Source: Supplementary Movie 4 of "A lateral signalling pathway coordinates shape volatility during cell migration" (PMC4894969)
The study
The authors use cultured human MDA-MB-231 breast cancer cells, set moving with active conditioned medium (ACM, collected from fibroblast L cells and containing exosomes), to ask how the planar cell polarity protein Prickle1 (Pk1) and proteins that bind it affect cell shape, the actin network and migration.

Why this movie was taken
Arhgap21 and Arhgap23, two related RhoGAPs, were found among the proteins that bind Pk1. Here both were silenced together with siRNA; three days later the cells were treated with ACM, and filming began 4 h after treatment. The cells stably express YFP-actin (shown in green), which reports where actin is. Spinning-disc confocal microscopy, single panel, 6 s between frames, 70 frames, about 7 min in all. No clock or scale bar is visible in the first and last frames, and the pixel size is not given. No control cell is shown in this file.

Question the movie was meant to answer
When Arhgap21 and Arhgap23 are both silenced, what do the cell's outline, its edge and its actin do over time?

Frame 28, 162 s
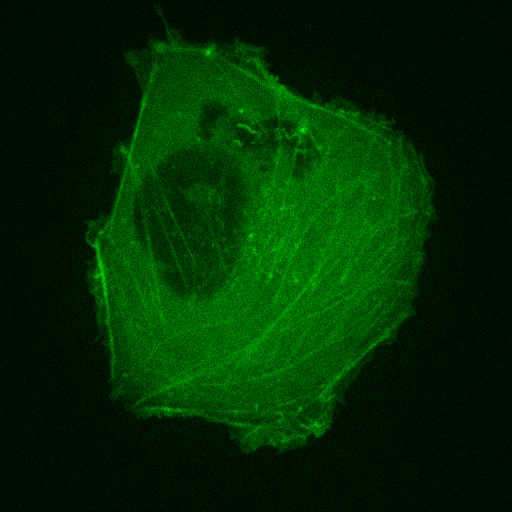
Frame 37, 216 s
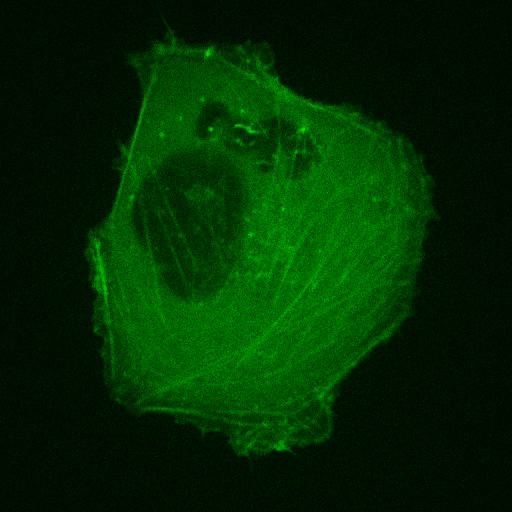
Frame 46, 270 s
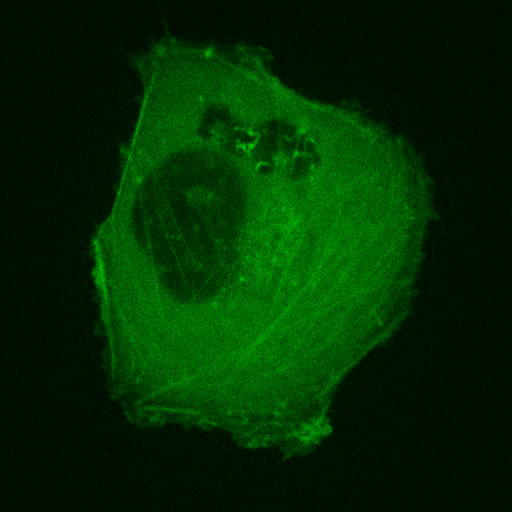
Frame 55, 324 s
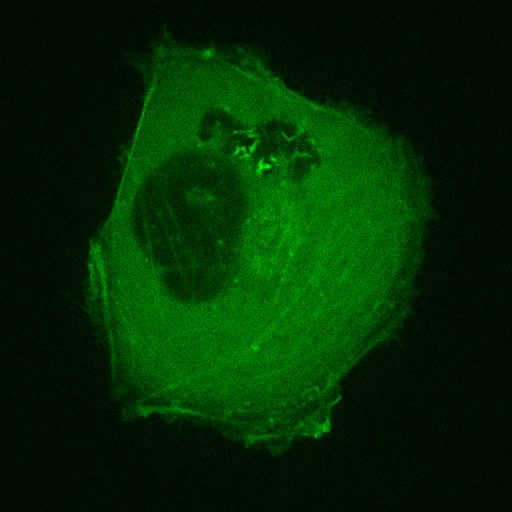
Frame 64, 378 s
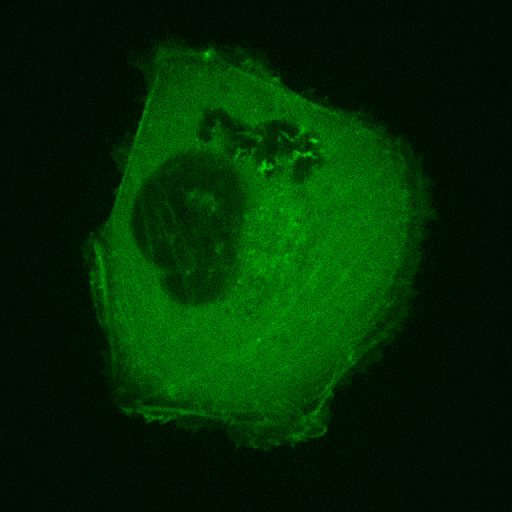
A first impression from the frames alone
Actin builds up at the contacts between neighbouring compartments, while the outermost compartment stays largely bare. In the early frames actin is a row of beads in this zone. From about 216 s it becomes arcs, and by 306-330 s thick branched strands brighter than the cytoplasm. The strands lie mostly between adjacent dark compartments. The crescent-shaped compartment nearest the upper nuclear-side margin stays dark and gains little actin. The strands then dim unevenly by 414 s, last on the side away from the nucleus. The cluster hardly moves. Endosomes and macropinosomes are known to carry branched actin. Enrichment at contact faces could instead mean the compartments are being tethered, squeezed, fused or kept apart. Neither the background nor the question predicts this. The ACM contains exosomes, so uptake compartments are one guess. Focus drift could sharpen the dark lumens, but should not favour some interfaces and spare a neighbour.

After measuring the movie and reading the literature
Actin strands around clustered vacuoles, with focus drifting
In one breast cancer cell lacking two RhoGAPs, bright actin strands come and go around a cluster of actin-poor, vacuole-like compartments while one neighbour stays bare, but the focal plane was drifting, the strands are not mainly at vacuole-to-vacuole contacts, and whether they truly assemble and disassemble remains open.

What cannot be shown comes first. This single-plane movie of one cell has no z-stack, marker or replicate, and its focus moves, so true actin build-up cannot be cleanly separated from a changing view. The contact claim was tested and failed.

Beside the nucleus lies a cluster of compartments that exclude YFP-actin. Early frames show straight fibres and beads. Arcs then outline lumens, and at about frames 47-60 thick strands reach 1.6-1.9 times cytoplasm before fading on the left while the right stays bright. One crescent-shaped compartment stays at or below 0.94 of cytoplasm at its rim. That much is seen.

The strands are not mostly between neighbours. Typically 14-35% of strand length from frame 29 has lumens on both sides. Bright pixels near lumens are flanked about as often as any others near lumens, with a clear excess in 2 of 9 frames, 45 and 65. Many strands face ordinary cytoplasm.

The optical section moves up: basal fibres fade, thin edges dim, cytoplasm brightens, and the nuclear silhouette grows. Cluster contrast follows fibre contrast at r = -0.92. I first argued that strands change too fast for drift, since basal fibres chosen early last 43-50 frames. A matched count weakens this: 12 of 28 cluster features last 20 frames or less, against 11 of 31 in the two fibre regions and 16 of 33 over the nucleus. What survives is the size of the changes: 20 of 28 cluster features shift by at least 60% in ten frames, against 10 of 31 in the fibre regions, though 16 of 33 over the nucleus and 22 of 34 perinuclear specks do so too. I put some real turnover at about 50% and pure drift through static actin at about 40%.

None of the three other YFP-actin movies, one cell each, shows a comparable cluster; the siPk1 cell has small holes with bright spots. Knockdown, exosome uptake and compartment identity are untested.

The paper does not report this. Its text treats edge dynamics, Supplementary Fig. 2d shows dark patches but kymographs only the margin, and Figs 1-4 do not describe vacuole actin. The nearest opened work is on macropinosomes with transient, gapped actin coats that cannot yet fuse, with actin spots flickering on large endosomes. What is left is a possible new setting for known behaviour.

Deciding test: focus-locked fast z-stacks with a membrane or dextran marker, scoring contact and free faces in control and silenced cells.

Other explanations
(1) Focus drift through static, branched actin between and around lumens: about 40%. Drift is shown, arcs shift steadily as slanted sheets would, and matched lifetimes do not differ. Against: the more frequent large changes in the cluster.
(2) Passing stress fibres or ordinary cytoplasm: true for the straight bundles and the dot at x303,y128, not for the curved late strands at 1.6-1.9x cytoplasm: about 5%.
(3) Dorsal folds or lumens open to the outside: not excluded without a membrane or fluid marker: about 5%.
(4) Actin that tethers, separates or fuses neighbours (a subset of the lead reading): no clean fusion event seen by eye; contact excess in 2 of 9 frames only.
(5) RhoGAP loss or exosome uptake as cause: untestable here, N=1 cell per condition, no ACM-free or marker control.

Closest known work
Nearest: PMC8590015 (opened, passages). Nascent macropinosomes in RPE1 cells have a dense, gapped actin coat and a transient Lifeact peak, and in that phase do not fuse even in extensive contact with neighbours. Same: incomplete actin around vacuoles. Differs: marked macropinosomes near ruffles, true time courses. What is left as new: only one more setting, a perinuclear cluster in one Arhgap21/23-silenced MDA-MB-231 cell with one bare member.
PMC11498936 (opened, passages): EGFP-actin spots appear, vanish and merge on large late endosomes; FRAP half-times 11-29 s; actin promotes homotypic fusion. Puncta, mouse cells.
PMC5927470 (opened, passages): actin patches on Coxiella vacuoles are preferred fusion sites.
PMC3098849 (opened, passages): actin regrowth disperses clustered endosomal vacuoles.
PMC8654373 (opened, passages): dense F-actin around early endosomes impedes fusion.
PMC3380866, PMC9274145, PMC4059726 (abstracts only): WASH domains, endosomal branched actin, ARHGAP22 on endosomes. No Arhgap21/23 vacuole-actin report found in my searches.

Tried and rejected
Contact-face enrichment as a general rule: rejected (excess in 2 of 9 frames). My first argument that strand lifetimes (8-20 frames) are too short for drift: withdrawn, because the matched count shows equally short features elsewhere and the early fibre templates were biased to long-lived fibres; the tile control had already failed. Pure drift: neither shown nor rejected. Cluster migration, repeats, saturation: rejected. Repeat in 3 other movies: not found. Tests that cannot be run: z-stack, membrane, fluid or organelle marker, Arp2/3 or WASH, replicate cells.

